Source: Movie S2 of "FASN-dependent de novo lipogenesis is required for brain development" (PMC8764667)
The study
The authors delete or inhibit FASN, the enzyme that makes fatty acids from glucose, in embryonic mouse cortex and in forebrain organoids grown from human embryonic stem cells (H9), and examine neural progenitors and tissue organisation.

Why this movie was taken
It follows live cells after CRISPR-Cas9 targeting of FASN. A 30-day organoid was co-electroporated with FASN guide RNAs and a GFP plasmid (pMax-GFP); Movie S1 is the non-targeting guide control. GFP marks electroporated cells; it does not report FASN level. After a title card, one panel shows one cortical unit in greyscale that appears inverted (dark = GFP signal). Red arrowheads are the authors' marks for radial glia processes of electroporated progenitors. Imaging began 24 h after electroporation (t0) and lasted 26 h, 13 frames, 2 h apart; the clock reads 26:00 h at the end. Scale bar 50 µm (the legend's "mm" is probably a typo).

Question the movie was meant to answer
What do GFP-labelled progenitors and their radial processes do over 26 h of imaging after FASN targeting, compared with the control movie?

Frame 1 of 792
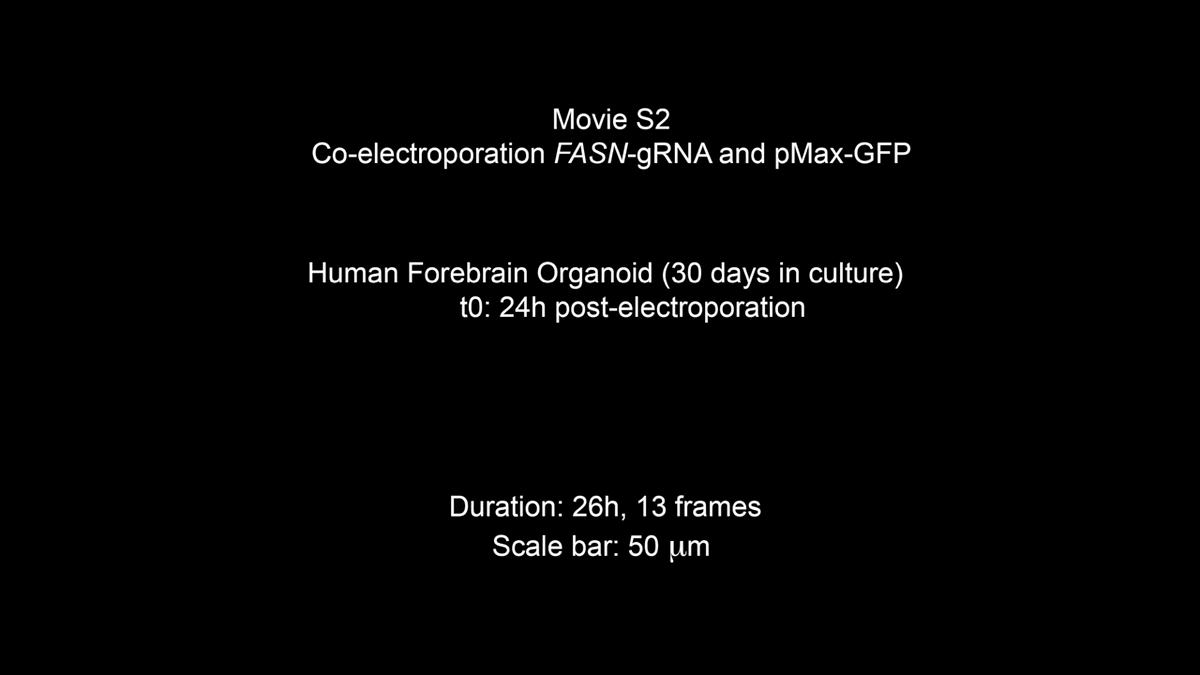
The system is a cortical unit in a human forebrain organoid, where radial glia form a pseudostratified epithelium around a ventricle-like lumen. In developing cortex, each radial glial cell anchors an apical process at the lumen through adherens junctions and sends a basal process outward. Its nucleus shuttles between the two as the cell cycles, dividing at the apical surface, and newborn neurons use the basal fibres as migration guides. That elongated shape needs a large membrane area, polarised trafficking and a stable cytoskeleton.

FASN builds palmitate from acetyl-CoA and malonyl-CoA, feeding membrane phospholipids and protein palmitoylation. Losing it could therefore affect process upkeep, polarity or proliferation; which of these matters here is what the experiment probes. Existing FASN protein and lipids, including any taken up from the medium, would probably delay an effect after the gene is cut, and editing may vary between GFP-positive cells.

No cells are visible yet: the title card only sets the state, a 30-day organoid, 24 h after FASN guides and pMax-GFP went in. Imaging thus covers roughly 24 to 50 h after electroporation, when protein loss may still be incomplete. Whether the progenitors start with intact processes remains to be seen.

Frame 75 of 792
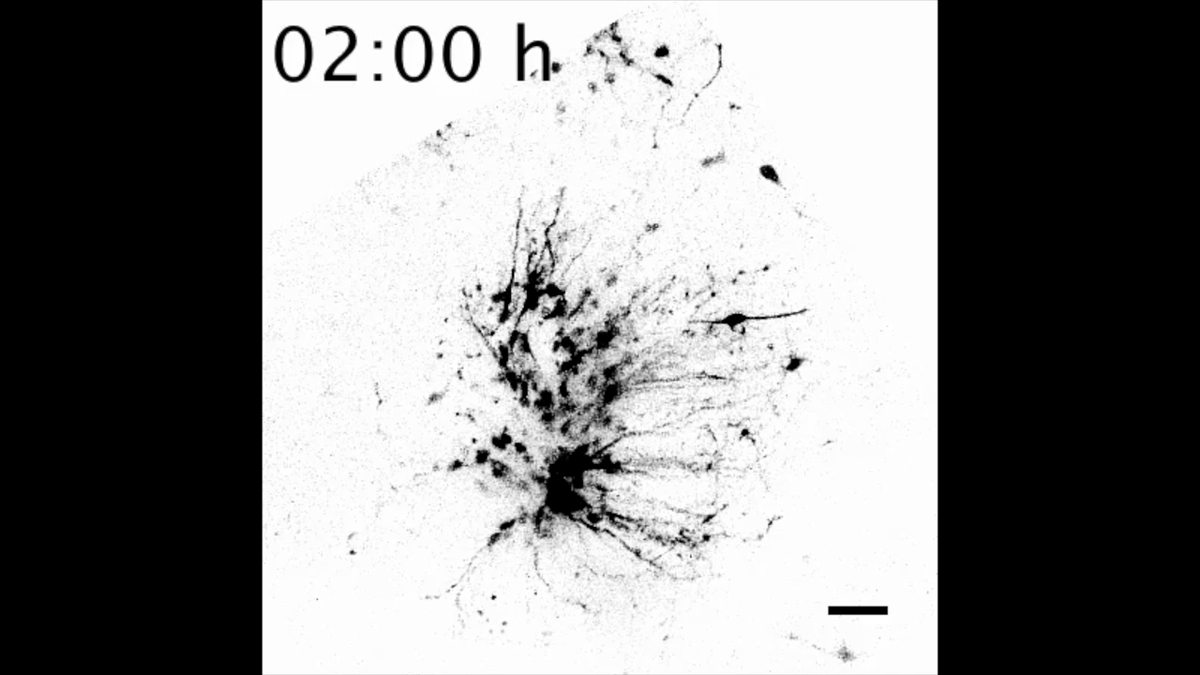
At 26 h after electroporation (clock 02:00), the radial glial scaffold is still largely standing. Labelled cell bodies crowd around the centre of the unit, and many send thin, roughly parallel processes outward, some for more than 100 µm. This fits progenitors with apical somata and basal fibres. A narrow unlabelled slit between the upper cells is probably part of the lumen; the densest cluster is too saturated to separate single cells.

Farther out, a bipolar cell with a long, radially aligned process could be a migrating neuron or a displaced progenitor; shape alone cannot decide. Several fibres look beaded or broken. That could be early damage, but normal varicosities, or thin fibres leaving the focal plane, would look the same.

FASN is probably only partly depleted by now, with existing lipids still supporting membranes. This is therefore a baseline: the processes formed, and the test is whether they persist.

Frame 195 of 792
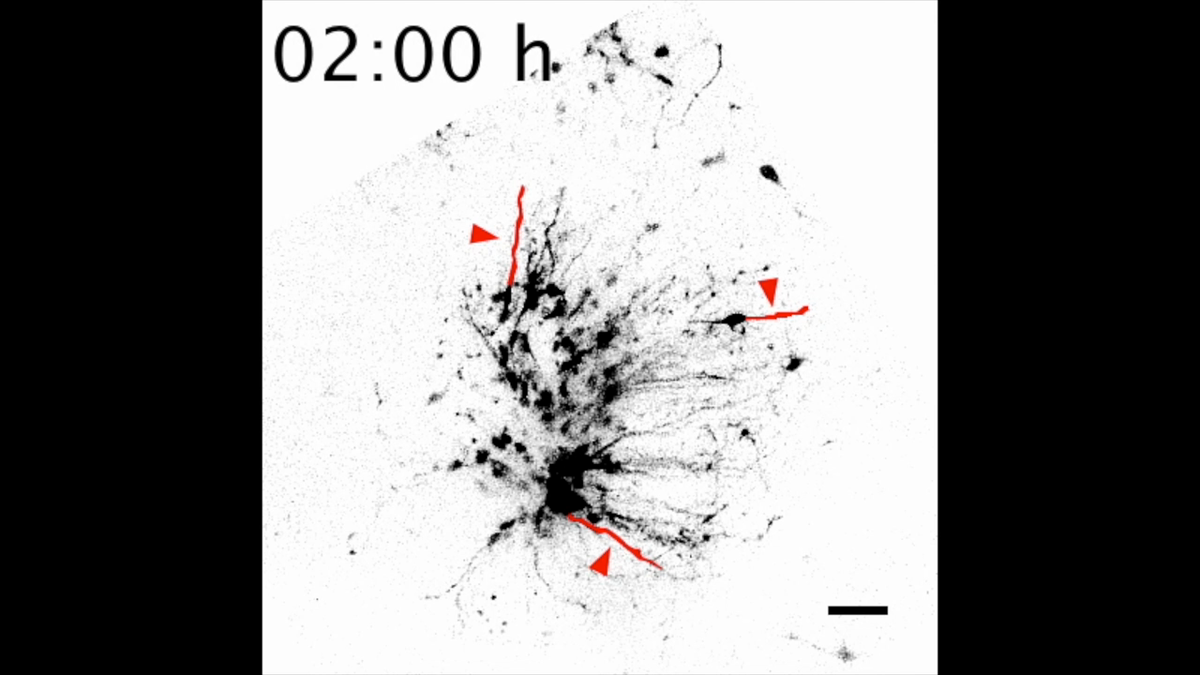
The organoid has not moved on: the clock still reads 02:00 h and every cell is unchanged. What is new is the authors' tracing of three processes as radial glial fibres: one from the cells beside the lumen and one from the dense cluster, each about 90 µm long, and the 55 µm outward process of the bipolar cell.

The authors therefore read that bipolar cell as a progenitor. If so, it may be a radial glial cell displaced from the lumen, since its inward process fades well short of it; a migrating neuron still isn't excluded by shape.

Before tracing, all three fibres looked largely continuous, suggesting that GFP fills them as intact cytoplasmic extensions. They sample different soma positions, so loss in all three would point to a shared failure of process upkeep, whereas loss in one could be ordinary remodelling or focal drift. Three chosen fibres can't represent the whole scaffold.

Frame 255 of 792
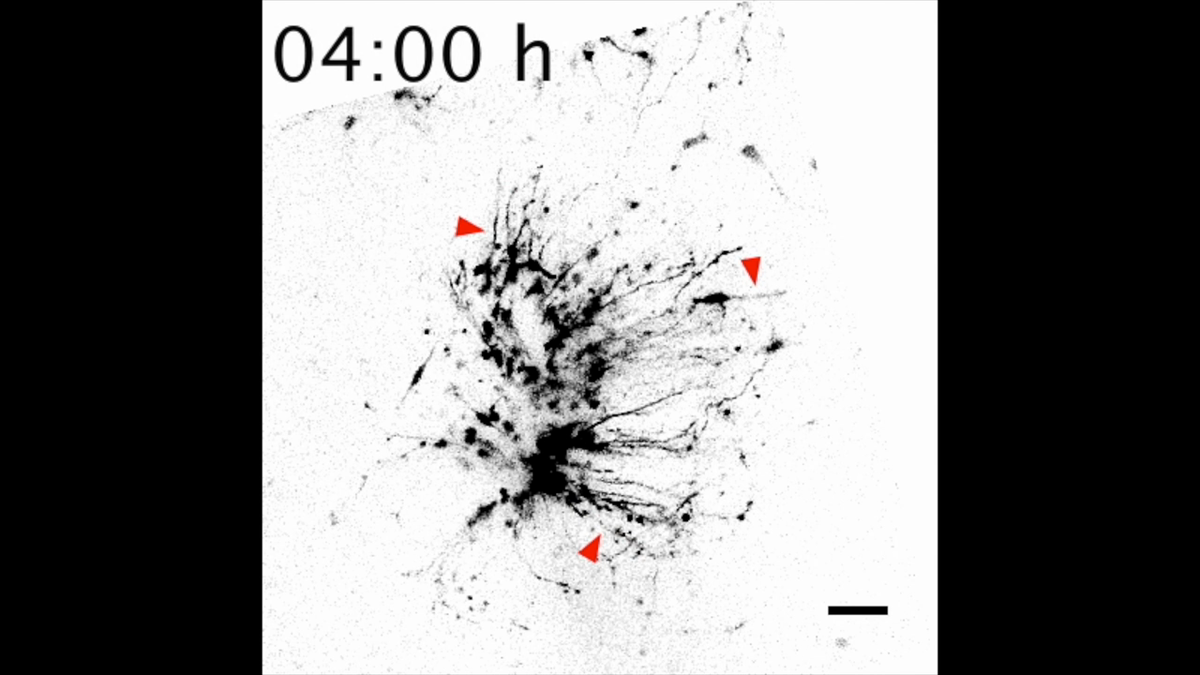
Two hours on, most of the radial scaffold persists, so FASN targeting has not caused a general collapse of processes by about 28 h after electroporation. The marked fibre above the lumen still runs outward for close to its original length. The bipolar cell keeps its outer process, though fainter, while its soma has become more spindle-shaped and its thin inward process is no longer clear. That could be retraction or movement of the soma, but one interval can't separate these from a change in depth.

The marked fibre below the dense cluster is the exception: only fragments and bright puncta lie along its path. Local beading or retraction is possible, but the whole tissue has shifted and other cells and fibres have come into focus, so it may simply have left the plane.

Several neighbouring fibres that looked broken are now continuous, which weakens early damage as the explanation for those gaps. Remaining lipid and FASN are probably still supporting many processes.

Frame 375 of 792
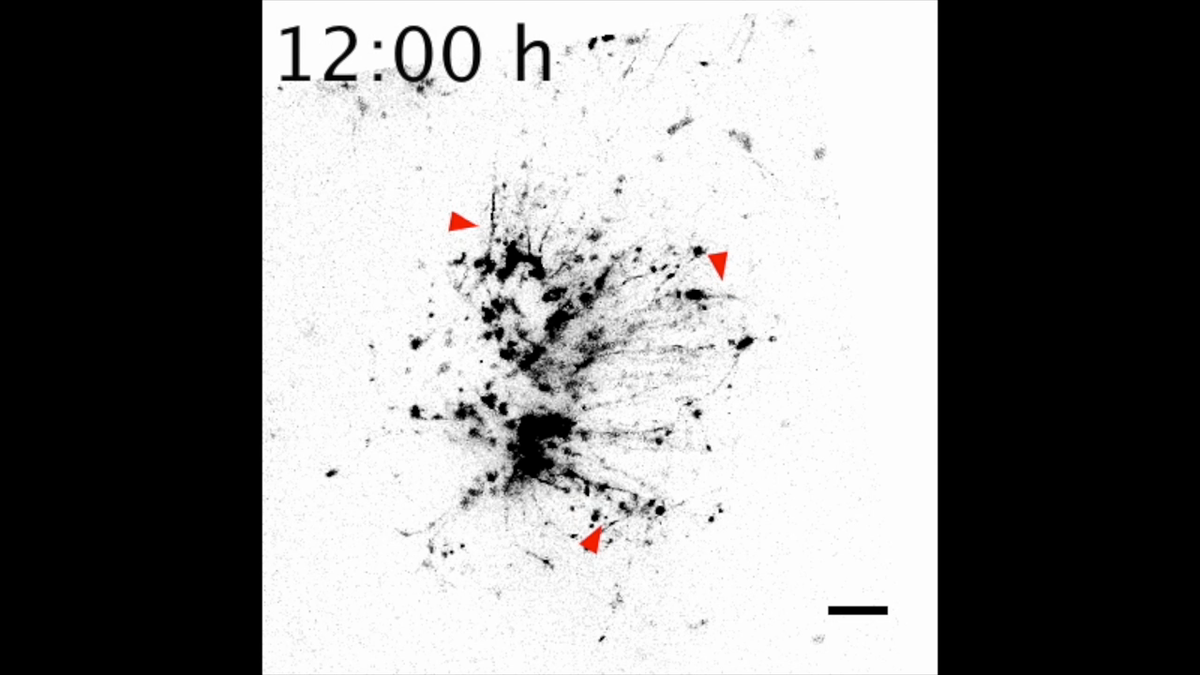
The radial scaffold is now being lost piecemeal, between about 28 and 36 h after electroporation. The visible length of long processes falls by about half, mostly by 08:00 h, then roughly holds to 12:00 h. The long fibres from the dense cluster fade first, leaving faint strands and rows of round GFP-filled beads. Near the marked bipolar cell, a neighbouring fibre breaks up while its outer end swells into a compact body. The bipolar cell holds its outer process until about 10:00 h; by 12:00 h its soma is compact and the process is shorter, about 35 µm, and faint. A spindle-shaped cell on the opposite flank loses its outward process and becomes compact by 10:00–12:00 h, keeping a thin inward one.

Defocus could hide thin fibres, but rounding and beading suggest real shape change. The marked fibre below the cluster has not returned as a continuous process, so focal drift alone now looks less likely. The marked fibre above the lumen survives, thickened near its base, while several neighbours fade, so loss is uneven.

Failing membrane supply or cytoskeletal support after FASN depletion could probably cause this, perhaps unevenly because editing varies. Electroporation stress or phototoxicity could look similar. So could mitosis: in other human tissue and organoids, dividing radial glia thin their basal fibre to a string of varicosities, and younger neuroepithelial cells retract it, but both recover after division (PMC5290330).

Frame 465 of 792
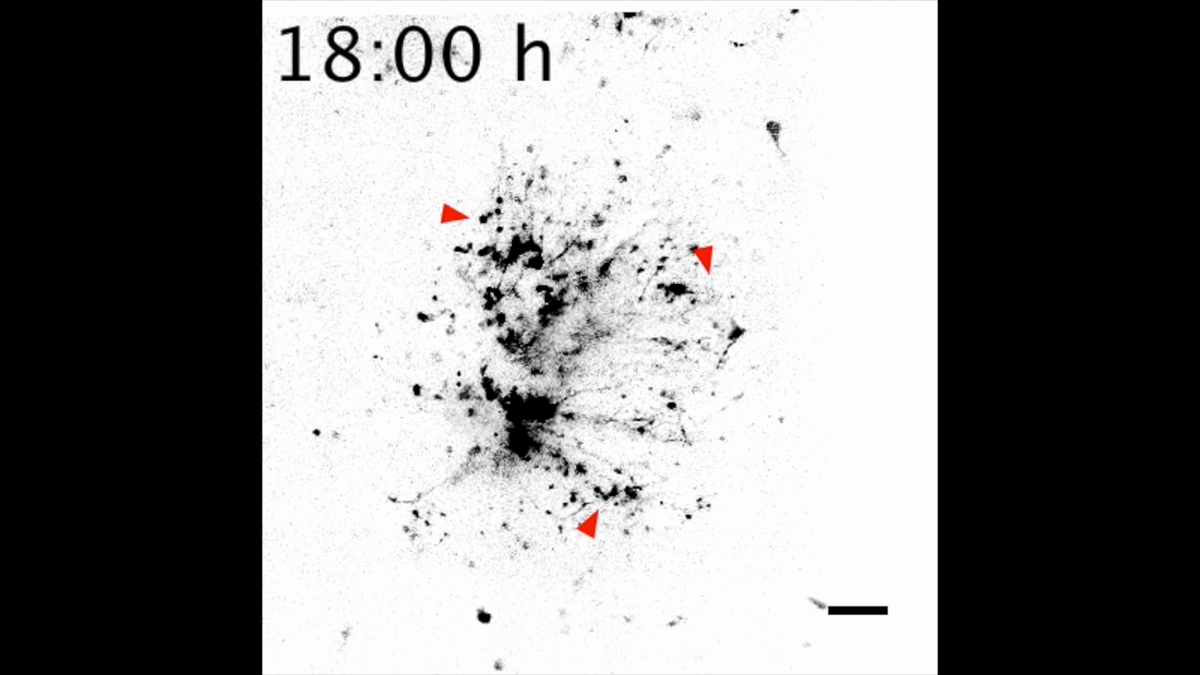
The progenitors keep losing their radial processes, and their labelled bodies now dwindle too: between 12:00 and 18:00 h the visible length of long processes falls by more than 40% and the labelled soma area by about a quarter. Process loss still leads, but dimming, shrinking or dying cells may contribute. The marked fibre above the lumen, the best survivor so far, keeps a shortened strand at 14:00 h; at 16:00 h it is thinner, with a large GFP-filled swelling beside its base, and by 18:00 h round swellings have replaced most of it. Below the dense cluster, a nearly continuous strand breaks into clumps and beads by 18:00 h. Fragmentation in place fits local cytoskeletal or membrane failure better than smooth retraction, though drift may hide thin remnants.

The marked bipolar cell does not decline steadily: it tapers again at 14:00 h and its outer process is clear at 16:00 h, then only a short stub is left at 18:00 h as its soma becomes irregular. A retained process could explain this as well as regrowth. The compact spindle cell on the opposite flank keeps a short, beaded inward process throughout, so its collapse is incomplete.

Some thin fibres from the cluster still persist. Uneven editing or lipid reserves could explain this, but the movie measures neither.

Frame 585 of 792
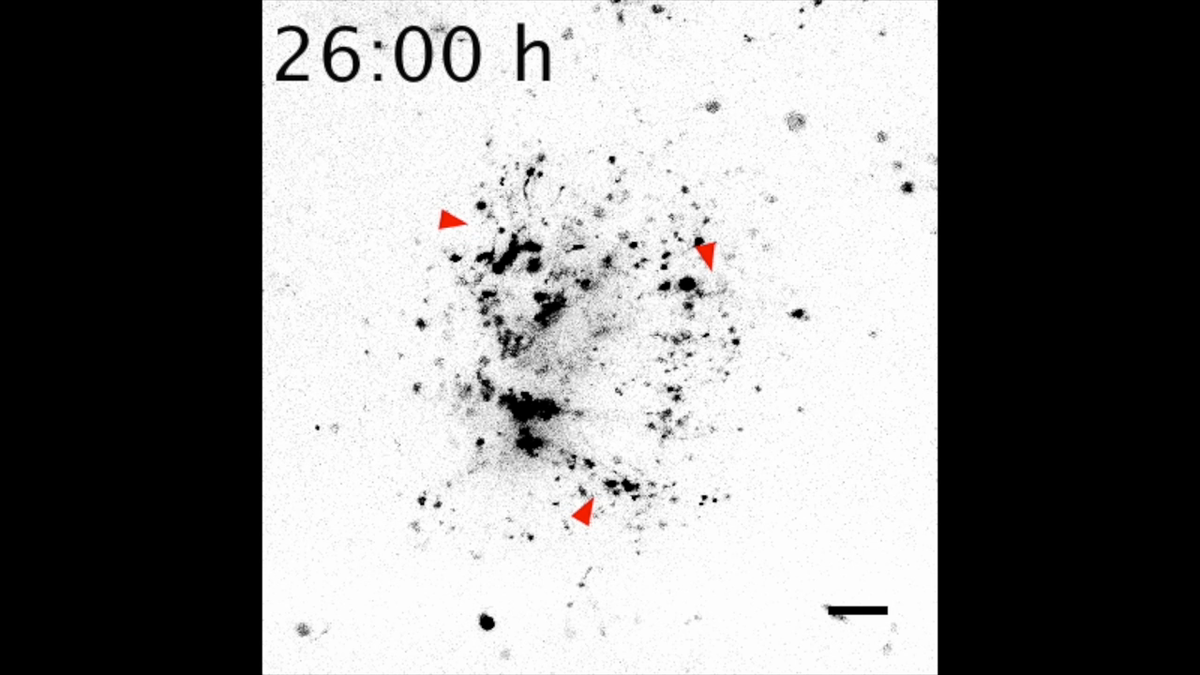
The scaffold now fails almost completely: between 42 and 50 h after electroporation the progenitors lose nearly all their long radial processes. The last thin fibres from the dense cluster, which I suggested might be spared, thin out by 20:00 h and break by 22:00 h; a branched fibre running the other way is lost in the same two hours. Their middle stretches vanish, while GFP-filled beads remain in a band roughly 80–110 µm from the cluster. That points to fibres severing and fragmenting, since retraction would draw cytoplasm back to the soma. One short process above the lumen persists.

The marked bipolar cell rounds up by 22:00 h and stays round, without its process. A dividing cell would normally regrow its process within about an hour (PMC5290330), so mitosis fits this poorly. Isolated beads or clumps lie near the other two marked paths. Labelled soma area drops by another 30%, so lost cytoskeletal support and dying cells both remain possible; no death marker tells which.

One angular cell beyond the fibres apparently moves about 49 µm outward in two similar steps by 22:00 h, then slows, so motility isn't abolished everywhere.

In the control unit over these hours, long processes show no comparable net loss and labelled soma area does not fall, so bleaching under matched imaging would not explain this. Rounded bodies also accumulate there, so rounding alone is not specific to FASN targeting.

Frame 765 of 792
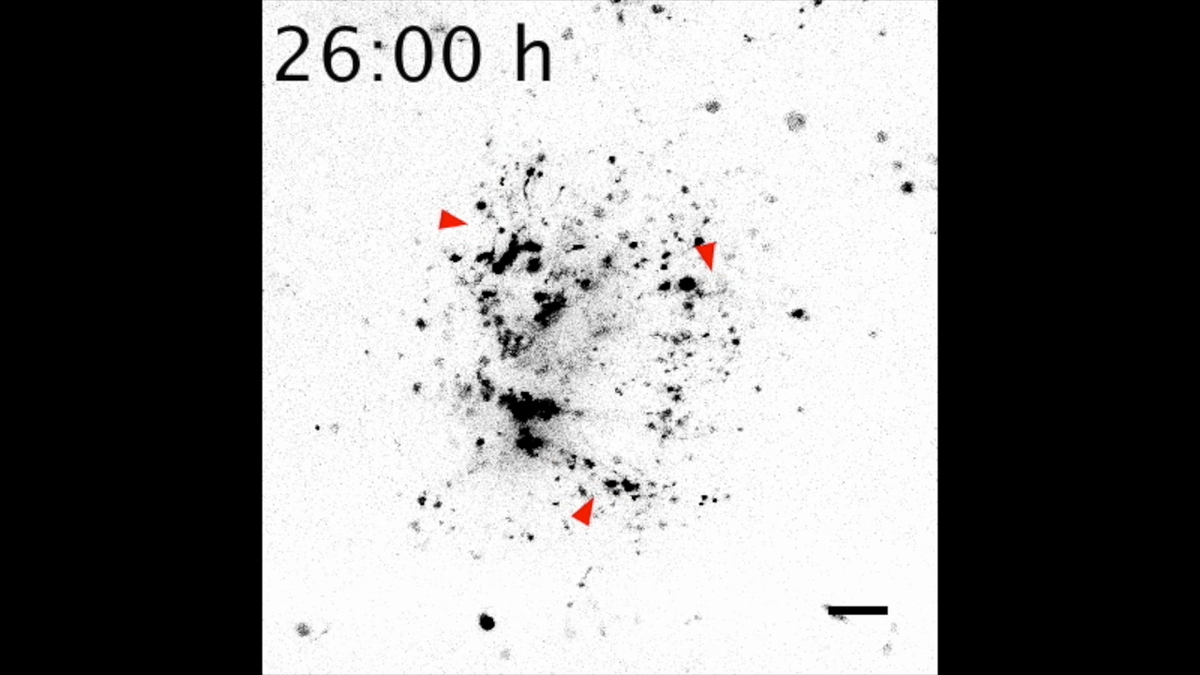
The organoid has not advanced: the clock stays at 26:00 h and no cell changes, so this says nothing about whether the loss continues beyond 50 h after electroporation. The authors lay tracings matching the starting fibres over the final tissue, then remove them, making the loss at these three sites explicit.

The rounded, formerly bipolar cell still abuts its tracing, but no continuous process follows it. Only small, scattered beads lie near the path above the lumen. Below the cluster, a row of clumps runs roughly parallel, mostly about 5–9 µm to one side; it could be the shifted fibre's remains or a neighbour's.

All three progenitors thus lose their visible processes despite different soma positions, favouring a shared failure of upkeep. In the control unit, thin processes are still visible at all three marked sites at this time, though some are faint and one unmarked neighbour there has broken into beads. That supports a FASN-targeting effect without proving it from one unit each. Depleted membrane lipid or disturbed polarity or cytoskeleton is plausible, but death of edited cells or local damage in this unit could do the same.

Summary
Radial glia span the cortical unit from a lumen-side attachment to outward processes, a shape needing sustained membrane supply, polarity and cytoskeletal support. At clock 02:00, 26 h after electroporation, GFP-filled cells show this arrangement: somata crowd centrally and long processes run outward. Most of the scaffold persists at 04:00, although the marked fibre below the dense cluster is already fragmentary. Long-process length then halves, mostly by 08:00, and many fibres have faded or beaded by 12:00, unevenly. By 18:00 the marked fibre above the lumen is largely reduced to swellings, and the marked bipolar cell keeps only a stub after a clear process at 16:00. The last cluster fibres break by about 22:00. At 26:00 almost no long processes remain. Central somata stay labelled, but labelled soma area has fallen by more than half, later than the processes. Fragments left along or beyond former fibre paths favour breakdown in place over simple retraction. Depleted membrane lipid or disturbed polarity is plausible, but the movie measures neither.

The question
Labelled progenitors begin with long radial processes and progressively lose nearly all visible ones, including the three marked by the authors; some cells round up. Frames 195, 255, 375, 465 and 585–765 show the sequence; 765 repeats the last time point. From its 04:00 peak to 26:00, the detected length of long processes falls by about three quarters. In the control movie (S1), it fluctuates with shifts of the tissue but is about the same in the last four time points as in the first four; thin processes remain visible at all three marked sites and labelled soma area rises. The comparison therefore supports process loss after FASN targeting. It also shows that rounding and occasional fibre beading occur in the control, so these signs alone are not specific. Equal imaging would argue against general bleaching or phototoxicity, but dying edited cells or local damage remain possible, and GFP reports neither editing nor FASN level. One unit per condition cannot show how general the response is.

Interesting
1. By 26:00 GFP-filled beads form a band roughly 80–110 µm from the dense cluster, with cleared stretches between. Processes may sever locally, resembling axon fragmentation. Healthy radial glia also carry varicosities, which hold trans-Golgi proteins and nucleate microtubules (PMC7822038), so breakage might begin around them. I am moderately sure of fragmentation, unsure of its mechanism; some beads may be dying cells. Image membrane and microtubule reporters every few minutes, with caspase and calcium sensors.

2. Fibres fail at different times, and the bipolar cell's process is clear again at 16:00 before its final loss. Lipid reserves or editing may differ between cells, and repair may briefly compensate. Uneven timing is fairly certain; recovery could be a focal change. Use volumetric imaging, then stain each cell for FASN, and test palmitate rescue.

3. An angular cell beside the fibre tips, which until 16:00 drifts slowly inward like the bipolar cell, moves about 22 µm outward by 20:00 and 27 µm more by 22:00, then slows. Losing scaffold contact might release it, or it may be a migrating neuron. The intermediate position makes one moving cell fairly likely, though 2 h gaps leave identity unproven; a small GFP-filled body near its old place could be its severed trailing process. Track with nuclear labels and stain for SOX2 and doublecortin.

